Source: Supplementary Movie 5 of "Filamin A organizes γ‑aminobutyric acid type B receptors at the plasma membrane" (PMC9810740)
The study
The authors use single-molecule imaging, super-resolution microscopy and biochemical assays to ask what controls where GABA-B receptors, which respond to the inhibitory neurotransmitter GABA, sit and how they move on the cell surface. They test whether the actin-binding scaffold protein filamin A plays a part.

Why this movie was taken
It follows individual receptors on living primary mouse hippocampal neurons, after similar work in a simpler cell line. Neurons express SNAP-tagged GABA-B1 at low levels and are labelled with a membrane-impermeable fluorescent SNAP dye, so only surface receptors are seen. TIRF imaging, one panel: receptor signal in grey, blue circles around detected particles, magenta lines for their tracks. In these experiments a GFP-tagged presynaptic (Bassoon) or postsynaptic (Homer) marker was co-expressed; none is visible here, and the file does not say which was used or whether GABA was added. The legend gives 28 ms per frame, but the printed clock runs 0 to 2.99 s over 300 frames (about 10 ms each). Scale bar 5 µm.

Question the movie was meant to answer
How do individual GABA-B receptors behave on the surface of a neuron, and does this differ between receptors or places?

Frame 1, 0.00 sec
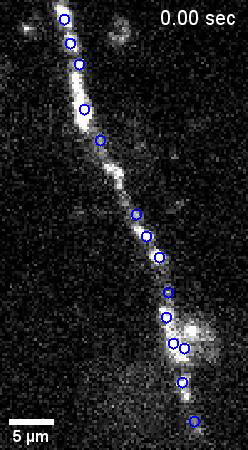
GABA-B receptors sit in the plasma membrane of this hippocampal neurite as obligate heterodimers: GABA-B1 binds GABA, and GABA-B2 activates Gi/o proteins. From other work, presynaptic receptors curb calcium entry and transmitter release, while postsynaptic ones open GIRK potassium channels, so where receptors sit shapes which signals they control. They reach and leave these sites partly by diffusing laterally in the membrane, and the cortical actin beneath, with scaffolds such as filamin A, could slow or trap them. This recording tests that by following surface receptors one at a time.

At the start, receptors are unevenly spread along a single thin process, with discrete spots, often a few micrometres apart, alternating with dim stretches and elongated bright patches. The 14 detected particles differ in brightness: faint ones may be single receptors, whereas saturated spots and patches probably hold several receptors too close to resolve, although membrane lying nearer the glass also looks brighter in TIRF. Where the signal broadens beside a diffuse patch, the neurite may have a varicosity, a branch or a contact with another process. Without the Bassoon or Homer signal, neither synapses nor axon versus dendrite can be assigned. No tracks exist yet, so mobility remains open.

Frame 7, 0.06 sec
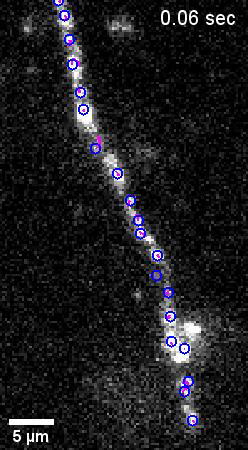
Receptors already seem to differ in mobility, even though they share the same stretch of membrane. One faint particle, in the dim gap below the long bright patch, wanders back and forth and ends about 1 µm from its start, as expected of a receptor diffusing laterally with little hindrance. By contrast, the particle within that patch and one where the neurite broadens barely shift, and most others draw only short, compact tracks. Those receptors may be held by a scaffold or confined by the actin mesh, but a spot containing several receptors would also look steadier, and faint spots are located less precisely.

The upper bright patch has dimmed and now resolves into separate peaks, and detections rise from 14 to about 20. Photobleaching or receptors spreading apart could explain this; it need not mean new receptors reached the surface. Diffusion rates are uncertain, because the interval is 0.06 s by the clock but about 0.17 s by the legend. Distance is doubtful too: compact spots look 0.7–1 µm wide by the printed bar, against about 0.35 µm by the bar in the paper's CHO-cell movie, so lengths read here may be overstated roughly twofold. These tracks are also too short to prove trapping.

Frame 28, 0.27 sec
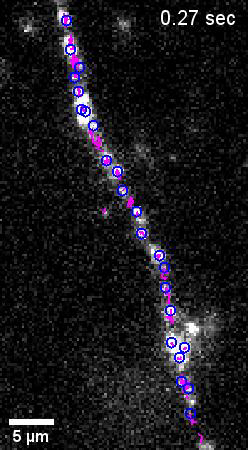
The difference in mobility now holds over a longer stretch: some receptors diffuse along the neurite while others stay put. The receptor in the dim gap travels about 1.5 µm back toward the long bright patch by 0.20 s, leaving a dense, repeatedly retraced trail. It is then lost, and the particle later detected nearer the patch may not be the same one. Other trails, such as those just above the broadened region, stretch along the neurite, as expected when a narrow process limits sideways movement, so elongation alone does not imply directed transport.

By contrast, two particles in the broadened region and one in the middle of the neurite hardly shift, favouring local retention by scaffold or actin for these, although unresolved clusters remain possible. Another particle in the broadened region drops out and returns in place, so changing detection counts (now 23) partly reflect intermittent detection rather than receptor arrival. None of this yet identifies filamin A as the anchor.

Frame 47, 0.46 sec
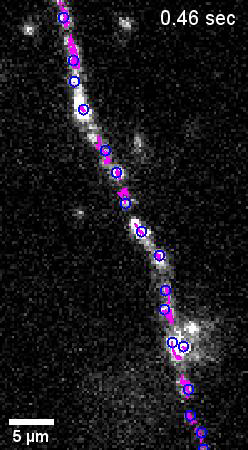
Receptor mobility now brings receptors together, while some neighbours remain in place. In the middle of the neurite, one receptor moves from about 2.5 µm to 1.4 µm from the steady particle noted earlier, and by 0.40 s the two blur into one elongated bright spot. The single detected position shifts between them, then returns to where the steady particle sat, with a second lobe beside it at 0.46 s. This fits a mobile receptor meeting a retained one, but in such a narrow membrane diffusing receptors must often pass one another, so the overlap does not show binding or trapping.

The particles on either side of this pair still hardly move, strengthening the case for local retention, while another nearby trail spreads over roughly 1 µm. The fall from about 23 to 17 detections probably reflects merged spots, missed detections and possibly bleaching; it need not mean internalisation.

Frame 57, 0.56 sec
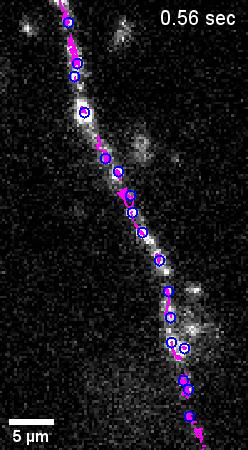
The encounter in the middle of the neurite proves brief. The neighbouring lobe, about 1.3 µm from the steady particle at 0.46 s, is detected separately about 2 µm away by 0.53 s and about 2.5 µm away by 0.56 s, while the steady particle stays within a fraction of a micrometre of its place. This fits a mobile receptor diffusing up to a retained one and away again, and gives no sign of lasting binding. Their identities were not secure while the spots overlapped, however, so a different receptor may have left.

The two particles in the broadened region and the one in the upper bright patch also hold position, while just above the broadened region detections shift and come and go along the neurite. Mobile and retained receptors thus still share one continuous membrane, suggesting that hindrance is local, probably from actin or scaffold contacts, or from clustering. Detections climb to about 21 by 0.52 s and are back near 17 by 0.56 s, a swing too quick for delivery or internalisation and more likely to come from spots separating and merging.

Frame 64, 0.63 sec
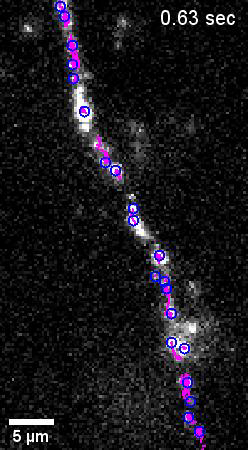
The receptors keep meeting and separating, and crowding now limits what can be said about each one. Just above the dim stretch leading to the broadened region, a bright, untracked spot about 1.5 µm from a steady particle blurs into it by 0.58 s. Two positions are detected there at 0.60 s and only one afterwards, while the steady particle stays put. This probably is another mobile receptor reaching a retained one, with no evidence that they bind.

In the middle pair, both particles hold about 2.5 µm apart until 0.62 s, so the receptor that seemed to leave slowed afterwards. A third position then appears between them, and by 0.63 s the lower one is undetected within a continuous bright stretch, so identities are lost. The nearby dense trail also ends, though a faint spot remains there, so internalisation need not be inferred.

The two receptors in the broadened region remain fixed. The upper patch lengthens around an almost stationary peak, suggesting several receptors, some freer than others.

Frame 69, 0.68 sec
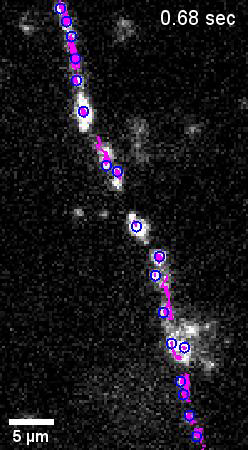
Several receptors now crowd together in the middle of the neurite. The chain of spots there, about 4.5 µm long at 0.63 s, shortens to a compact bright group of roughly 3 µm by 0.68 s. Only one position is detected within it, and it shifts by less than 1 µm, so it probably marks the brightness centre of several receptors, not one trapped molecule. Chance convergence in a narrow process could produce this, so it does not by itself show a binding site.

Just below, two neighbouring receptors stay in place, while the cluster of detections above the broadened region shifts along the neurite by up to a few micrometres and shrinks to one. That pattern suggests mobile receptors, though identities may have switched. Above the crowded group, a receptor goes undetected briefly and returns to the same spot, strengthening the case for retention there; a second lobe flickers beside its steady neighbour. The pair in the broadened region still does not move, while the untracked signal beside it spreads and breaks up, perhaps from mobile receptors on adjoining membrane.

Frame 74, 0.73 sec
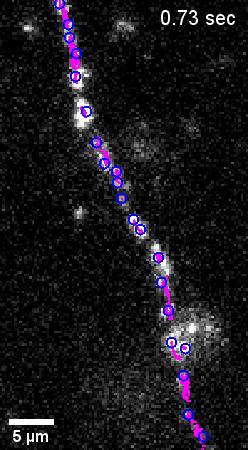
The crowded receptors in the middle of the neurite begin to resolve, supporting the view that the single position at 0.68 s marked several molecules. Two overlapping detections appear at 0.69 s, and from 0.70 s two receptors sit about 1.3 µm apart and barely shift, while the surrounding signal shrinks and dims. Mobile receptors have probably left, though bleaching could contribute. A faint particle detected nearly 3 µm above from 0.72 s may be one, but its path was not followed.

Just below, only the upper of the two neighbours called steady earlier still qualifies. Its companion fades and is lost after 0.71 s; the position detected lower down belongs to a separate particle that appeared at 0.69 s. By 0.73 s elongated signal flanks the steady receptor, as expected if mobile receptors pass a retained one.

The broadened region's pair remains fixed despite changing signal beside it. Detections rise from 18 to 21, probably through better separation rather than surface delivery.

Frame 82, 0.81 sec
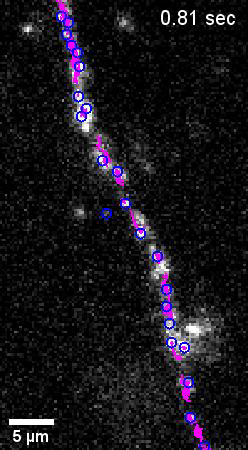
Close neighbours in the middle of the neurite now separate, so their brief pause at 0.70–0.73 s was not stable retention for both. The upper receptor moves away along the neurite, widening the gap from about 1.4 µm to 2.6 µm by 0.76 s, while the lower one stays near its place apart from a brief shift. Another particle then appears just above, so the detection 3.8 µm away at 0.81 s may not be the same receptor.

The upper bright patch probably exchanges receptors with its surroundings. Signal from the spot above spreads toward it and bridges the gap by 0.77–0.78 s; by 0.81 s the patch dims, lengthens and yields three detections. Its earlier steady peak therefore need not have been one trapped receptor.

By contrast, the pair in the broadened region stays fixed, and the steady receptor above disappears at 0.80 s but returns in place, supporting local retention. One of the 23 detections lies off the neurite, at a spot that was also detected on and off between 0.21 and 0.37 s. A dye molecule stuck to the glass would behave this way; random noise would not return to the same place.

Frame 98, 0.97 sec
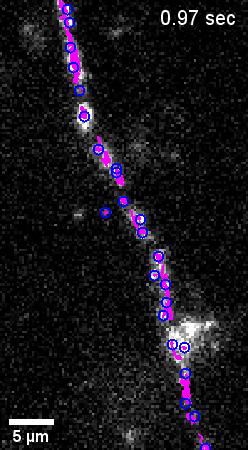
Mobile receptors spread apart below the broadened region while others nearby hold position. A single detection there becomes two about 1.3 µm apart at 0.89 s, and the gap widens steadily to about 3.3 µm by 0.97 s. This fits diffusing receptors that had overlapped, not a bound complex; most of the widening comes from the lower one, which shifts about 1.4 µm against about 0.8 µm for the upper. The pair in the broadened region stays fixed even as the signal beside it brightens and reaches the neurite, and the receptor in the dim stretch is lost at 0.89 s but returns within about half a micrometre.

The steady receptor's lower neighbour, lost after 0.71 s, is detected on and off from 0.82 s at its old place, so it may never have left, or the site may have taken in another receptor.

The upper bright patch, stretched at 0.81 s, is compact from 0.89 s and holds around one nearly stationary position. Receptors probably regathered there, which suggests a site that retains some of them loosely, though crowding hides any exchange. The off-neurite particle is detected almost continuously at its fixed place, as expected of dye stuck to glass.

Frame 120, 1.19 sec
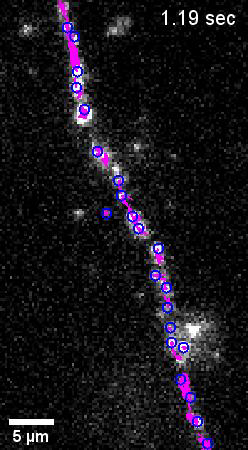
Retention is briefly broken at two places and looks longer-lasting at others. Between the middle of the neurite and the broadened region, two detected positions stay within about half a micrometre until 1.11–1.12 s; each then shifts about 1 µm toward the upper end of the neurite. The upper one is back near its old place by 1.16–1.18 s and then shifts upward again, while the lower one is still displaced at 1.19 s. Receptors could be slipping from weak scaffold contacts, or hopping between actin-bounded compartments and being caught again, but signal stretches around both, so the tracker may instead have picked up neighbours.

Just below them, the receptor that had flickered since 0.82 s holds within about 0.3 µm in most frames while detections beside it come and go, and the pair in the broadened region also stays fixed. These are strong candidates for lasting retention.

Below that pair, the two separating receptors draw back to about 1.9 µm by 1.04 s. Only one is detected at 1.08 s, and two are again about 2.3 µm apart by 1.19 s. Such reversals favour diffusion over directed transport, though identities are not secure. The signal beside the broadened region contracts to a compact spot, through receptor redistribution, bleaching or membrane moving relative to the glass.

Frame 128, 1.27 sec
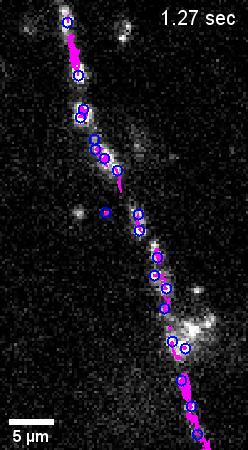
Two receptors seem to converge in the stretch between the upper bright patch and the middle of the neurite, but only the upper one need really have moved. It shifts about 1 µm down the neurite from 1.19 s and then nearly stops. The lower position had been occupied almost continuously since the start; at 1.19–1.20 s the particle is detected about 1 µm farther down, making the gap about 4 µm, and by 1.22–1.23 s it is back in place, about 2 µm from the upper one. A bright spot stays at the old place meanwhile, so the tracker probably switched to a neighbour while the retained receptor remained. Detections appear above them by 1.26–1.27 s, making a chain, while the fainter receptor below is last detected at 1.24 s, through bleaching, missed detection or movement into the chain.

The upper patch yields two positions, about 1 µm apart by 1.27 s, reinforcing that it holds several receptors. Just above it, two spots merge into one.

The pair in the broadened region keeps its place, one member dropping out only briefly, as does the steady receptor above. Signal beside that pair extends again, so bleaching alone cannot explain its earlier contraction; redistribution or membrane movement is likelier.

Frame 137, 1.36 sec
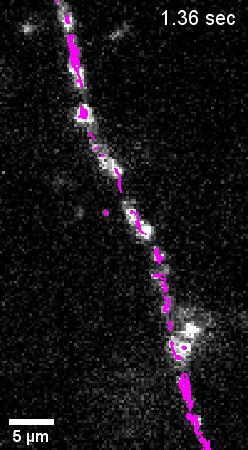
Mobile receptors regroup in the middle of the neurite while a few neighbours hold position. Two receptors there, just under 2 µm apart at 1.27 s, are momentarily about 3.3 µm apart at 1.30 s, then settle near 2.5 µm. As an untracked bright lobe just below them disappears, the lower position shifts toward it and brightens, probably because a receptor diffused from the lobe into this group; bleaching plus unrelated movement is also possible.

Below, one receptor stays within about 0.2 µm until 1.34 s but its signal is weak at 1.36 s, through blinking, bleaching or escape. In the broadened region, one of the fixed pair is undetected from 1.32 s although bright signal remains at its site, so departure need not be inferred. Above the upper patch, signal spreads along the neurite and yields up to five detections, suggesting dispersal. The patch itself returns to one position, still consistent with loose retention.

At 1.36 s every circle is absent while receptor signal persists: an overlay gap, not receptor loss.

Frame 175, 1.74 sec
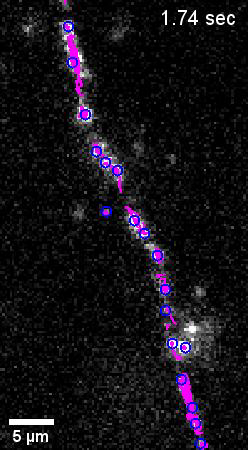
Retention looks more durable in the broadened region, while receptors just above it keep mixing. There, two positions held from about 1.49 s are about 2.2 µm apart at 1.55 s, close to about 1.3 µm by 1.61 s, give one bright spot between them at 1.68 s, and are again about 2.4 µm apart at 1.74 s. This fits receptors that meet and part without lasting binding. Both positions return to within about half a micrometre of where they had been, however, so these may be two preferred places between which receptors move, and identities could swap while they overlap.

The broadened region's missing partner is back in place by 1.37 s, drops out at 1.61 s and returns, so it had probably not left. The receptor just below the middle group stays near its place, with brief shifts of under 1 µm. The upper patch also keeps its peak as its signal stretches and compacts again, consistent with a retaining site that exchanges receptors.

The off-neurite particle barely shifts, so stage drift does not explain these movements. The middle group dims, through bleaching or dispersal of receptors.

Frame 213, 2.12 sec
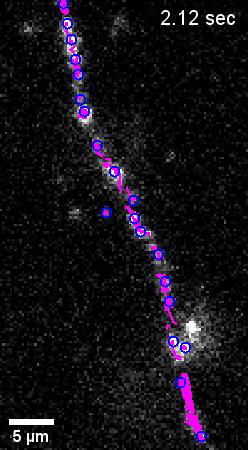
Receptors keep redistributing in the middle of the neurite, and the traffic reaches the receptor held just below. The middle group, dim at 1.74 s, brightens at its lower end by 1.80 s, and the signal then stretches toward that receptor by 1.99 s before separating into two positions about 2.4 µm apart, then 1.5 µm. This rebound means bleaching alone cannot explain the earlier dimming. The held receptor is undetected at 2.01–2.05 s, when only a position 1–1.6 µm higher is called while signal remains near its old place; it is detected there again from 2.06–2.07 s. It may have been hidden by arriving receptors, or have been displaced and caught again.

Above this group, the dim gap is probably sparsely occupied rather than closed to diffusion: a receptor is detected there at 1.79–1.83 s, and faint ones from 1.89 s. Near the upper end, a compact bright spot at 1.87–1.99 s gives way to a chain of detections by 2.12 s, fitting receptors that gather briefly and disperse. The upper patch keeps its peak.

The pair in the broadened region stays fixed while the signal beside it fades, spreads and becomes compact again. Just above, two receptors approach to about 1.6 µm at 1.99 s, then part to about 2.3 µm.

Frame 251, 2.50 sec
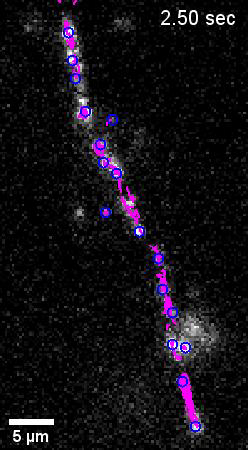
Some positions that were only visited before are now held more steadily, so mobility may vary over time as well as between places. Between the upper patch and the middle of the neurite, three positions, about 1.5–2.3 µm apart, stay within about 0.7 µm from 2.18 s, though the uppermost is undetected at 2.22–2.27 s. The lowest has been occupied almost continuously since the start, so only the upper two are newly steady. Transient scaffold or actin contacts could hold them, but exchange of unresolved receptors could also keep a position constant.

Just below, detections shift between there and the steady receptor in the middle of the neurite, and by 2.50 s none is called although signal remains. That receptor and the pair in the broadened region still barely move; the receptor between them is mostly undetected at 2.18–2.26 s but returns in place. Below the pair, one receptor stays within about half a micrometre while detections come and go farther down, so the two that separated earlier no longer look equally mobile, if their identities held.

Toward the upper end, the chain thins as neighbouring signals merge, while the upper patch keeps its peak. The signal beside the broadened region spreads, briefly refocuses, and turns diffuse again, so redistribution or membrane movement remains likelier than simple bleaching.

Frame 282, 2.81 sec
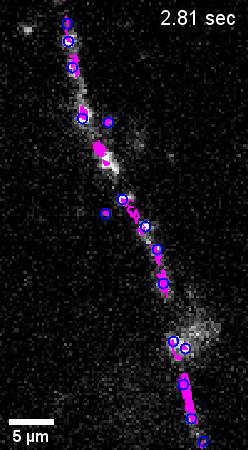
Crowding, as much as retention, may explain the apparent pause between the upper patch and the middle of the neurite. The three positions there jitter and drop out in turn; even the lowest, occupied almost since the start, is undetected from 2.73 s. By 2.81 s none is detected, although a bright, continuous stretch of signal remains. Receptors therefore did not simply leave; several probably overlap, which weakens the case for three individual receptors held there.

The steady receptor in the middle of the neurite keeps its place until 2.80 s. A neighbour that had come close is no longer detected after 2.66 s, but an unassigned lobe appears about 1.2 µm from the steady receptor by 2.71 s. At 2.81 s the steady position is about 0.7 µm toward the lobe, through release or blurring with an arriving receptor.

The broadened region's pair remains fixed, the strongest case for local retention. Just above it, one receptor is undetected from 2.64 s, but positions within about 1 µm are called again at 2.72–2.74 and 2.79 s, so bleaching need not be inferred. Below the pair, one receptor holds while two farther down come within about 1 µm, then are called 2.8 µm apart two frames later, at 2.78 s. One position jumps almost 2 µm in a single frame, which is likelier a switch between receptors than diffusion.

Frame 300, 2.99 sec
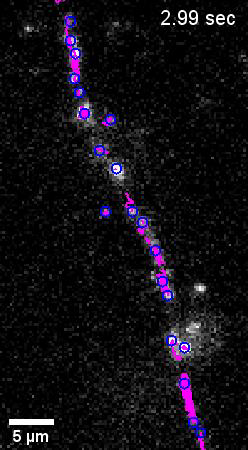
Several receptors now emerge from the crowded stretch above the middle of the neurite, supporting the view that they overlapped there. The signal shortens and dims as one position is detected by 2.84 s near the long-occupied place at its lower end, then others come and go, leaving two about 2.8 µm apart.

In the middle of the neurite, retention of the long-steady receptor no longer holds with certainty. Its position stays about 0.7–1 µm above its old place, with brief dropouts, and the old place is not called again. It may have escaped, or a mobile neighbour may have been detected instead. Higher up, a more recently held position is last detected at 2.86 s. A bright spot there is untracked at 2.87 s, beside a new position whose track then moves about 2 µm down the neurite by 2.99 s, which again could be escape or replacement.

The broadened region's pair stays within about 0.3 µm, with one brief dropout, and the receptor below also holds. Overall, this neurite's receptors range from apparently diffusing to apparently retained, sometimes within micrometres. Crowding limits identification, and without a filamin A perturbation or synaptic signal, neither the anchor nor the type of site can be named.

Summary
GABA-B receptors reach and leave their signalling sites partly by diffusing in the plasma membrane (shown for axon terminals in hippocampal neurons, PMC4987283), where actin and scaffolds could hold them. Along this one neurite, receptors start unevenly spread, in spots, bright patches and dim gaps (0.00 s). Some soon wander 1 µm or more by the printed bar (0.06–0.20 s), while two in the broadened region stay fixed through 2.99 s, scattering only about 0.1 µm, apart from brief detection losses. In the middle of the neurite, mobile receptors meet and part without clear lasting binding (0.40–0.56 s), crowd together (0.68 s) and separate (0.76 s). Further pairs seem to spread or rejoin (0.89–0.97 and 1.55–1.74 s). The upper patch stretches and compacts around a nearly constant peak. Some held positions shift about 1 µm (1.11–1.19 s) or drop out (2.01–2.05 s) and are then reoccupied; the long-steady one in the middle is not detected at its old place after 2.81 s. Neurite signal falls by about half, probably mainly through bleaching. Receptors therefore mix along a continuous membrane with local, sometimes temporary, retention.

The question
Partly. Receptors do not behave uniformly: some shift back and forth along the neurite, while others barely move within micrometres of them. The frames at 0.56, 0.97, 1.74 and 2.99 s show the broadened region's pair in place beside extended, changing tracks. A nearly static off-neurite spot argues against stage drift.

Behaviour also appears to vary between places, because the same places stay preferred. The map of where receptors are detected in the first second resembles that in the last (correlation about 0.7, against at most about 0.3 when one map is shifted along the neurite). Crowding (0.63–0.68 and 2.81 s) still allows identity swaps, and a steady bright spot may contain several receptors. With no visible Bassoon or Homer, the movie cannot compare synaptic with extrasynaptic membrane. Without perturbation, it cannot implicate filamin A.

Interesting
First, the broadened region's pair stays fixed while neighbouring signal spreads and refocuses. This could be a contact site or varicosity with anchored receptors. I am confident of the fixed positions, but not of the cause. Synaptic labels, two-colour actin imaging and filamin A knockdown would test it.

Second, several places empty or blur and are then reoccupied, including the upper patch, a position between it and the middle that is detected in about nine of ten frames, and one below the middle that is lost at 0.71 s and detected again from 0.82 s. They may be loose traps that exchange receptors, membrane closer to the glass, or partly the tracker's habit of spacing crowded detections. I am moderately sure the upper patch holds several receptors. Sparser labelling, photobleaching recovery and a uniform membrane dye would separate these.

Third, apparent jumps, such as 1.3 to 3.3 µm between 0.89 and 0.97 s, seem too fast for ordinary receptor diffusion, even at 28 ms per frame. Part is probably calibration. Printed clocks run about 10 ms per frame here but about 67 ms in the paper's CHO-cell movie, although both legends give 28 ms. Compact spots measure 0.7–1 µm here against about 0.35 µm there by each movie's own bar, so distances here may be overstated roughly twofold, unless defocus broadens the spots. Identity swaps in crowded stretches explain others, so the readings of free diffusion are tentative. Checking the raw calibration and tracking very sparse receptors would settle this.

